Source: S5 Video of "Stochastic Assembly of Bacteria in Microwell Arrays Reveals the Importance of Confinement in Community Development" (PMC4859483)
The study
The authors etch arrays of microwells of different diameters into silicon (nominal depth 20 µm), seed bacteria into them, peel off a parylene mask to remove cells outside the wells, seal the wells with an agar-coated coverslip and follow the bacteria by fluorescence microscopy.

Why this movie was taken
It follows Pseudomonas aeruginosa PA-01 expressing GFP in an array of 5 µm diameter wells; other movies show larger wells. Log-phase cells (OD600 0.25) were seeded in BSA-coated wells and sealed under LB agar at 30°C. Single panel, epifluorescence, 10× objective, 100 ms exposures. Each regularly spaced spot position is one well. Colour is false colour for GFP intensity, used as a measure of the amount of cells: blue is low, green intermediate, red high. One frame per hour, with a clock in the lower left running from 0 to 10 hr. No scale bar; the grey border and black area are outside the image.

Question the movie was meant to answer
How does the GFP signal in each 5 µm well change during incubation, and how do individual wells compare with one another?

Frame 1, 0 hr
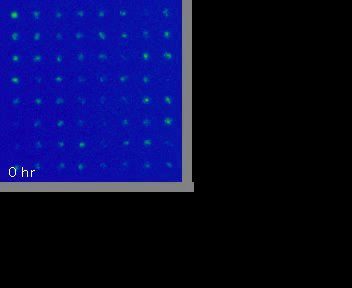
Each 5 µm well is a tiny, separate culture of Pseudomonas aeruginosa, a rod about 1-3 µm long that normally swims with a polar flagellum. The nominal well volume is about 0.4 pL, enough for perhaps a few hundred packed cells. Silicon walls separate neighbouring populations, while the LB agar lid confines the cells and lets nutrients diffuse in from above. Growing cells divide and make more GFP, so the signal should track cell amount, though it also depends on expression per cell, depth in the well and oxygen, which GFP needs to mature. The experiment asks how far each population grows, and whether its starting number shapes its later course or crowding and supply bring wells to a common limit.

At 0 hr the populations are small and unequal. Most wells carry weak GFP, one corner well stands out as brightest, and several are barely above background, so they hold very few cells, dim cells or none. Random capture during seeding probably explains most of this spread. Some signals are lopsided or split, suggesting a few cells or small clumps that only partly fill the well, although the 10× objective cannot count them. The surface between wells is dark, consistent with mask removal having cleared outside cells.

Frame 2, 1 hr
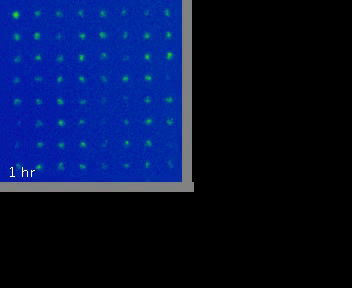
The populations have begun to diverge, but the array as a whole shows only a slight net gain in GFP. Several weak wells near the middle of the array have clearly brightened, and one top-row well that was almost blank now carries signal, so it held cells at 0 hr. Yet two fairly bright wells on the left edge have dimmed, and the bright corner well has barely changed.

Log-phase *P. aeruginosa* in rich medium at 30°C could divide about once in an hour, so the brightening wells probably include early growth, with others perhaps still adjusting to confinement. Growth alone cannot explain the losses. Cells swimming or settling to another depth in a 20 µm well would change in brightness without changing in number; cell death or lower GFP per cell is also possible. The background rises clearly across the whole field, including between wells, so it does not report growth and makes the faintest gains uncertain. Starting brightness does not yet predict which wells gain.

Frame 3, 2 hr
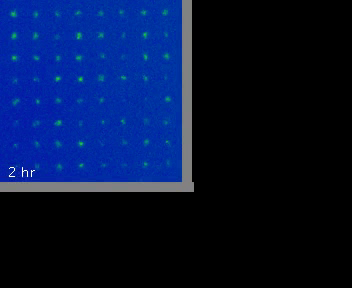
The populations lose GFP overall this hour: about half the wells dim, only a handful brighten, and the mean well signal falls by roughly a quarter. Among the few gains, a nearly blank well in the sixth row and another at the right edge now hold small bright spots, so at least a few cells were probably there already, and a weak left-edge well has also brightened. In contrast, a well in the fifth row has faded almost to background, several others toward the right have dimmed, and the bright corner population has weakened.

Steady hourly division would have raised the signal in most wells by now, so my earlier reading of the 1 hr gains as probable early growth looks weaker. The cells are probably still in lag, adjusting to confinement. Swimming, settling or a change of focus could alter how much GFP is collected, and a small focus change or bleaching would fit a drop shared by so many wells. Any division could be masked by these shifts or by less GFP per cell. The fading well could also have lost cells through death or escape, but no bright cells appear between wells.

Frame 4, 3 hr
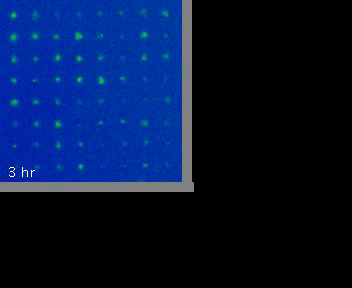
The populations are diverging further, with growth probably under way in some wells but not across the array. Several populations in the second row, the fifth well of the fourth row and the third well of the sixth now give GFP signals that are both brighter and broader. In the left-edge well of the fifth row, a split signal has become a rounder, stronger patch, as expected if cells are dividing and filling gaps, although cells spreading or moving into focus could look similar.

Other populations lose signal: the fourth well of the sixth row and two weak wells in the bottom rows have nearly vanished, and several right-hand wells are dimmer. Gains are commoner on the left, so a slight focus tilt may contribute, but two wells in the seventh column brighten too. Depth changes, death or less GFP per cell remain possible for the faders. The third well of the second row rose from very weak signal, so low starting GFP does not rule out a later gain.

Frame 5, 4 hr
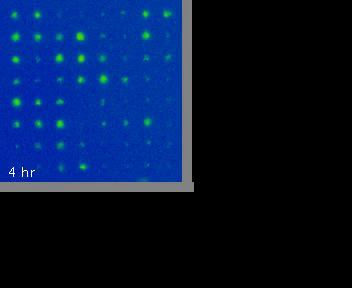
Growth now looks well established in a subset of wells, while other populations fade, so the array is splitting into winners and losers. About 28 wells brighten, most of them by half or more, against seven that clearly dim. The fourth wells of rows two and three are among the strongest so far, and the fifth well of row four has become a rounder, fuller patch, as expected if dividing cells are packing the well. Their second consecutive gain supports growth over chance depth changes. Gains in columns seven and eight also weaken my suggestion of a focus tilt.

The fourth wells of rows one, five and six are now essentially at background, and the second well of row three drops further. Winners and losers sit side by side under the same agar, so well-level causes such as cell number, damage or local sealing are more likely than general starvation. Death, loss of GFP per cell or escape remain unresolved. Starting signal is an imperfect guide: the weak left-edge well of row six and the initially faint third well of row two both brighten, whereas the corner well that began brightest barely gains.

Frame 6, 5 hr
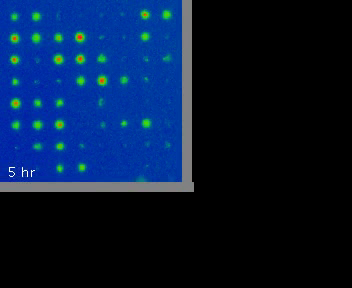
Most well-populated wells are now growing together, and this is the clearest array-wide gain so far: the typical brightening well roughly doubles its signal on the colour scale within the hour. GFP peaks sharply in the fourth wells of rows two and three, the fifth of row four and several left-edge wells, while the third well of row two rises strongly from a faint start. The split signal in the top-right corner well has become rounder, as expected if dividing cells are filling the space. Better focus alone is unlikely, since many weak wells remain weak.

The populations have probably left lag, with division and GFP synthesis outpacing depth shifts, though brighter GFP per cell could contribute. Growth is still uneven: the third well of row four fades further, the fourth of row five stays at background, and the seventh well of row two gains only about a third. Faint wells may hold too few viable cells, damaged cells or cells still in lag. The brightest wells show no common ceiling yet. A small diffuse GFP patch, at most a trace at 4 hr, now shows at the bottom edge outside the wells, so some cells may be growing or spreading under the agar there.

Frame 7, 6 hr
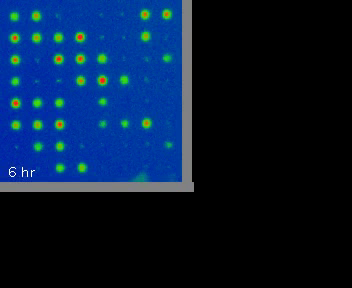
The growing populations are filling their wells, and the array is separating into growing wells and near-silent ones. Nearly every well with moderate GFP at 5 hr gains, including the slower seventh well of row two. The fifth well of row five turns from a crescent into a round, brighter patch, and the second well of row seven and last well of row three also round up, as expected if dividing cells fill gaps.

The brightest populations gain proportionally less: the fourth well of row two barely changes, and the first of row three and fourth of row three rise by only about a sixth, while a typical growing well rises by nearly half. Crowding or limited nutrients and oxygen may be slowing them, although the top of the colour scale could hide gains. Faint wells mostly stay faint, and the fourth well of row seven fades, suggesting few viable cells.

A diffuse, wedge-shaped GFP patch, already faint at 5 hr, enlarges at the bottom edge without matching a well. Cells are probably growing or spreading under the agar there, perhaps from a well just outside the field, so confinement may be imperfect locally.

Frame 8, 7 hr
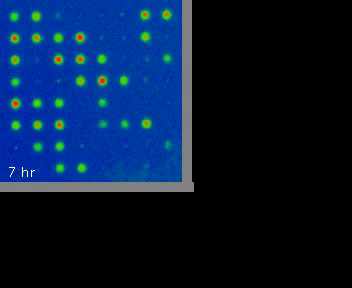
Net growth has nearly stopped across the array, and the populations are settling at different GFP levels. The brightest wells barely change, with at most a slight gain in the fifth well of row four. Wells of moderate signal also stall or slip a little, including the first wells of rows four and six. These lie well below the top of the colour scale, so clipping cannot be the main explanation, as I allowed at 6 hr. The cells are probably entering stationary phase as space, nutrients or oxygen run short, although low oxygen could also limit GFP maturation while some division continues. The unequal plateaus argue against a single common ceiling so far. Near-silent wells show no clear late recovery.

At the bottom edge, the compact patch outside the wells has become a broad, faint haze: its peak roughly halves while its visible area grows several-fold. Cells are probably spreading, perhaps by swimming in a liquid film under the agar. Spreading and growth could both contribute, because the haze holds at least as much visible signal as the patch did and more cells may have entered from outside the field.

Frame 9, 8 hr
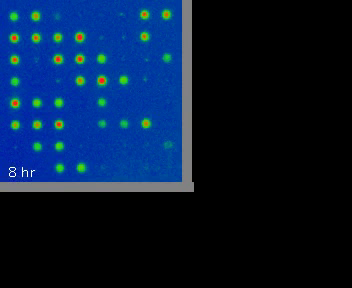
The populations remain at their unequal plateaus: the growing wells average only about 2% more GFP than an hour ago, too little to tell from a small change in focus or exposure. The first well of row three and the seventh of row two rise most, with smaller rises in the fourth well of row three and the first wells of rows two and six. The brightest wells barely move. Slow division as nutrients or space run short would fit the rises, but so would continued GFP synthesis or maturation in cells that have stopped dividing. Moderate wells such as the first of row four do not catch up, so crowding at one shared limit does not explain where they stop.

Weak populations show no rescue: the fifth and sixth wells of row six and the near-silent third of row four hold about level. The last well of row seven becomes dimmer and more diffuse, while the nearby haze outside the wells thins again. Its cells may be dispersing or losing GFP, perhaps where the seal is poor. A very faint one-sided haze appears above the first well of row five, one of the fullest, and could be early spillover.

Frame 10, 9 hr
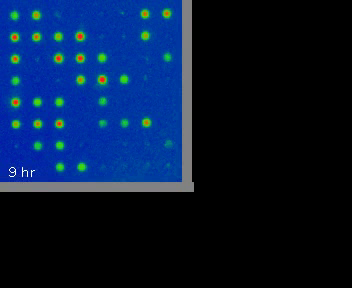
The populations are holding at their unequal plateaus, with a slight net loss of GFP of about 3%. The seventh well of row two falls back, so its 8 hr rise was probably mostly fluctuation. Small dips in the third well of row two, the first of row five and the fourth of row eight fit populations in which division has largely stopped. No well clearly rises and the background falls across the field too, so a small focus or exposure change, or bleaching, could explain much of the loss.

The fullest populations mostly keep their signal, and faint haze now borders some of them on one side: above the fourth well of row two and the first of row five, and beside the fifth of row four. Cells may be starting to spill under the agar from packed wells, which would also help cap the signal. Scattered light should form a more even ring, but the haze is close to background, so this remains uncertain.

The third well of row four is now almost silent. A tiny spot appears in the last well of row eight, near the earlier haze, possibly stray cells settling there.

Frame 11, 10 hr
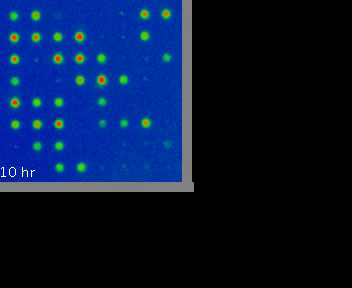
The populations stay at their unequal plateaus, with no array-wide change in GFP. Full wells such as the fourth of row two and the fifth of row four keep their signal, and moderate wells such as the first of row four do not catch up. Three or more hours of near-constant signal fit cells that have largely stopped dividing and hold stable GFP, although slow division balanced by loss would look the same. Neighbours under the same agar differ persistently, so local founder number, viability or oxygen probably matters, but GFP per cell could also differ.

The haze persists above the fourth well of row two and beside the fifth of row four, about as strong relative to the dimmer background, but weakens at the first of row five. Limited spillover therefore remains possible, though nothing here resembles the broad ragged patches that surround most of the paper's 20 µm wells at the same hour. The spot in the last well of row eight has faded, so those cells, if real, did not establish there. Other near-silent wells show only faint specks, with no delayed outgrowth by 10 hr; a few dormant or damaged cells could remain undetected.

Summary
Each well holds its own *P. aeruginosa* population, confined by silicon and probably fed through the agar lid. The cells divide and make GFP until space, nutrients or oxygen probably limit them. At 0 hr most populations were weak and unequal. Through 3 hr the array showed no sustained growth: a slight gain at 1 hr, a net loss at 2 hr and mixed changes at 3 hr, consistent with lag, swimming or settling, focus shifts and loss of some cells. Growth was established in a subset by 4 hr. By 5 hr it was widespread among the wells that would succeed, and many patchy signals became round as cells probably filled the space. The growing wells roughly doubled their colour-scale signal in each of these two hours. The 6 hr gains were the last broad ones. From 7 to 10 hr, about half the wells held unequal plateaus while the rest stayed near background. Stationary phase fits this best, although division balanced by loss, or oxygen-limited GFP maturation (PMC10623331), could look similar. Changes of a few per cent after 7 hr were within the likely fluctuation.

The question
The movie partly answers the question. GFP in successful wells rises little overall through 3 hr, climbs strongly by 5-6 hr, then levels off by about 7 hr (compare 3, 5, 8 and 10 hr). Wells do not converge: 33 of the 62 not hidden by the clock end at distinct GFP levels, from dim to very bright, and the others fade or never rise, often beside a growing neighbour. Starting signal barely predicts final signal (rank correlation about 0.1), but signal at 3-4 hr predicts it well (0.8-0.9), so the split is largely set by then. The direction and timing of change are clear. Cell number is not, because depth, GFP per cell and oxygen affect the signal, and the brightest wells are probably clipped. In the paper's 20 µm wells all 16 populations rise, even a late one, and spill out from about 9 hr, so the narrow wells, with fewer founders, may fail more often. One array of each size and different display scales cannot establish this.

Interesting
1. Initial brightness misleads. The seventh well of row five and the last of row six start fairly bright and are almost silent by 5 hr, while the nearly blank seventh well of row one becomes one of the brighter ones. Viability, escape or depth could explain this. Founder number may matter too: in droplets, lag of *P. fluorescens* shortens as inoculum grows (PMC10117806). The pattern is clear, its cause is not. Test: confocal counts at sealing, with a death stain and a flagellum mutant.

2. Plateaus stay unequal for three hours. Populations may differ in density, oxygen or GFP per cell, or wells in depth. I am fairly confident of the differences, since many lie below the top of the scale. Test: recover and plate single wells, measure depths, and use an oxygen-independent reporter.

3. Failed wells are commoner on the right (20 of 32, against 9 of 30 on the left), especially the lower right, near the haze that enters outside the wells from about 5 hr. Poor sealing or uneven drying might drive both, but many of these wells had faded before the haze spread. My confidence is low: this is one array, and some failed wells lie far from the haze. Test: replicate arrays with a dye-leak check and time-lapse cell tracking.

